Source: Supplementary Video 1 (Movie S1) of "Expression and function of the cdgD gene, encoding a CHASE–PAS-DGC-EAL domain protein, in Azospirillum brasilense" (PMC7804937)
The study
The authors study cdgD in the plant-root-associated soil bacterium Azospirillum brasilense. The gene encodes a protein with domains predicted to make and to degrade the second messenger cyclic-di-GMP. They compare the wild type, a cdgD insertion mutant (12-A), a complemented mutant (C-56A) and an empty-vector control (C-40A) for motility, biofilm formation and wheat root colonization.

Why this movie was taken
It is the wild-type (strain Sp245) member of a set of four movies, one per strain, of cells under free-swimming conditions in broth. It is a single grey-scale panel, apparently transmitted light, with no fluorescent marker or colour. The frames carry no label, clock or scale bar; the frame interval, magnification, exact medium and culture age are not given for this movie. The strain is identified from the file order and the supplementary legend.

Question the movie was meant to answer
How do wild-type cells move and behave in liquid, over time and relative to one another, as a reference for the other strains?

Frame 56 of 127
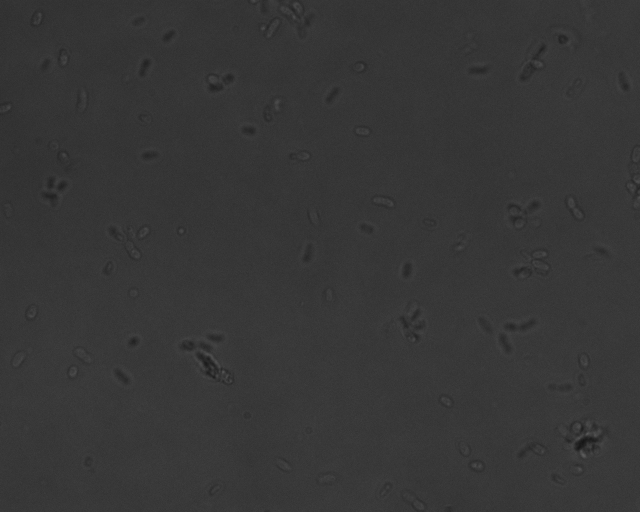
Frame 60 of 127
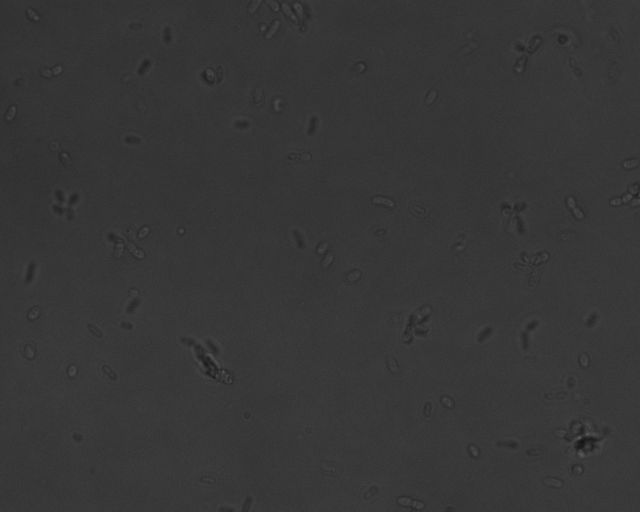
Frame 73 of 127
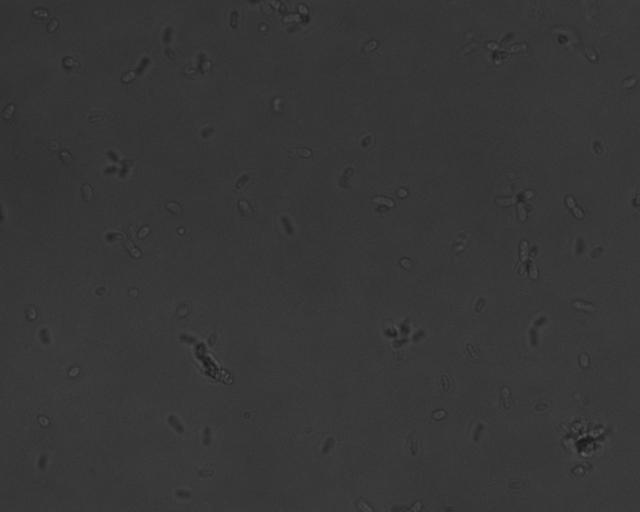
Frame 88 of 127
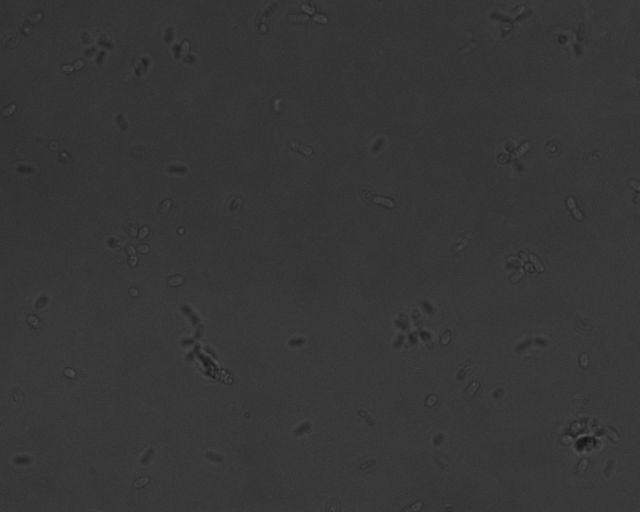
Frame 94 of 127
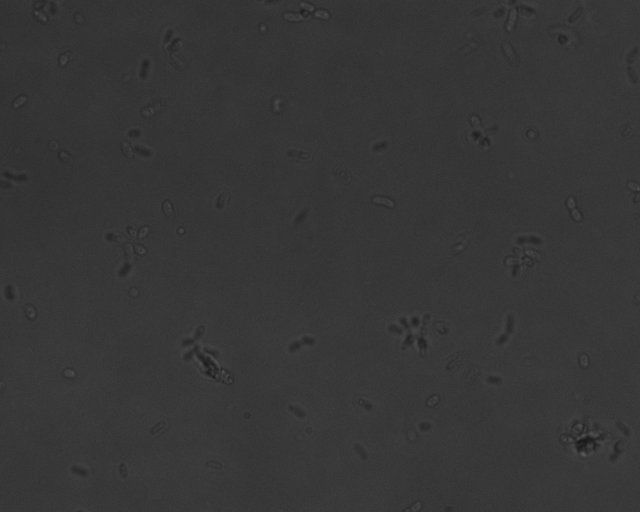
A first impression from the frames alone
Orbit of the turning pair widens and slows abruptly after a passing rod touches it. Seen: the pair circles one fixed point clockwise. A rod touches or overlaps it at about frame 61. It then keeps the same centre and direction, but the orbit radius roughly doubles and the step falls from about 36° to about 27° per frame. Inference: a flagellar or polymer tether was lengthened, bent or re-seated while the motor kept running. A longer arm raises viscous load, so slower turning is expected. This would be an accidental load-step test on the motor within one cell pair. The background does not predict that a neighbour can change how a cell is held.

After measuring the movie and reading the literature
Passing cell bump coincides with a wider orbit
In one event, a joined pair of bacteria circling a fixed point jumped within about two video frames to a circle two to three times wider around the same point just as another cell touched it, and turned more slowly afterwards, although about half of the slowing had come earlier.

What went against the reading comes first. This is one event in one pair. Of four contacts seen, one coincided with a wider orbit, one with the end of orbiting and two with no change of radius. None of three other movies showed the same widening, in a targeted search. The slowing is not one abrupt step, and the simple load explanation misses the measured speed. Flagella are invisible and cause cannot be tested.

What is seen is clear. Two joined rods circle a fixed point clockwise in the wild-type movie, the body turning in lockstep with its orbit. For sixty frames the junction lies 4.4 pixels from the pivot. At frame 61 a third rod touches the long cell; by frame 62 the distance is 12 pixels and it stays near 13.3 to frame 97. The pivot moves less than half a pixel. The pair is very probably unchanged: the long cell measures 16.25 pixels before and after, whereas the toucher measures 14.0 and the rod that leaves 13.25. Aliasing is unlikely, because 15 frames per second with 50 ms exposure would smear a hidden near-full turn.

Turning falls from 38.3 to 32.6 degrees per frame around the first contact, with no change in radius, then to 27.0 after the jump. About half the slowing therefore comes earlier.

The best explanation, inferred, is that the collision freed or re-seated part of an unseen tether, a flagellum or polymer strand, while its anchor held. A spontaneous slip at the moment of contact remains possible; the rough coincidence rate is one in seven.

The motor load test is not supported in its simple form. Modelled drag rises about 2.5-fold, so constant torque predicts about 0.40 of the earlier speed; 0.73 to 0.83 is seen. Thrust along the short cell would give about 0.8, thrust along the long cell about 1.2. Without walls or height in the model, none is established.

In Movie 4 a second cell joins an orbiting cell about the same centre, and orbiting stops after a further contact. That is a related change, not a repeat.

The source paper uses the movies only to say wild-type cells slowed and formed small flocs; Figure 3 shows swim rings. The nearest work opened, on P. aeruginosa spinning and then stopping on its polar flagellum, reports no neighbour-linked change of arm in the passages read. What remains new is one such instance, within ordinary tethered-cell mechanics.

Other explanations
(1) Spontaneous tether slip coinciding with a contact, about 18%. For: one event; a crude detector flags something within 8 px in 14 of 97 frames, so a chance coincidence is roughly 1 in 7. Against: jump on the very frame of a clear touch.
(2) Partner exchange, about 4%. For: a rod leaves fast at frame 62, about 41 px from the toucher if it is the same rod, while a released long cell would need only about 27 px; linked swimmers mostly move under 24 px/frame. Against: leaver 13.25 px matches toucher 14.0 px (single-frame SD about 0.5), not the long cell 16.25 or short cell 10.25; pair lengths persist.
(3) Artefact or aliasing, about 3%. Against: 15 fps, 50 ms exposure would smear a true -324 deg step through about 240 deg, yet rods are crisp; frame differences are uniform at 1.84-1.94, so no splice is seen.
(4) Height or tilt change as sole cause, about 5%. Against: lengths hold. For: peak darkness of the short cell drops about 10% in 62-79, then recovers in part.
(5) Separate gradual slowing. Partly true for speed: 38.3 to 32.6 precedes the jump. It cannot explain the radius.

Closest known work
Nearest opened: PMC6855561 (passages). P. aeruginosa held to glass by its single polar flagellum spins, then mostly stops and lies flat, or detaches. Same: polar-flagellum anchoring and state changes including stopping. Differs: antibody tethering; no neighbour contact or change of arm in the passages read.
PMC5514156 (passages): tethered E. coli rotate steadily for minutes; it recounts stator recruitment after load increases. Same: rotation against high load. Differs: no collision, no change of tether arm.
PMC8100600 (passages): A. brasilense CheY proteins, rotational bias and attachment; no tether event in passages read.
PMC5680276 (abstract only): tethered sperm rotate about the tether point.
PMC3434747 (Azospirillum transient clumping) could not be opened.
What is left as new: one instance of an arm change at a neighbour's touch with the anchor unmoved.

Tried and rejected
A connected-component tracker followed both cells only to frame 21 and mostly one cell later, so its radii were discarded. The first two-rod fit crashed. One abrupt slowing at 61 was rejected. The contact detector missed some contacts seen by eye and flagged isolated frames not checked, so it only gives a rough coincidence rate. Swimmer linking is near chance above about 12 px. Population rod lengths (n 876, repeats of the same cells, SD 5.9 px) are too mixed for a match probability. Movie 4 single-cell steps (median 173 deg modulo 360) are too close to half the frame rate to give sense or speed. No physical lengths are claimed since pixel size is not given. Labelled flagella, faster imaging and optical tweezers cannot be run here.

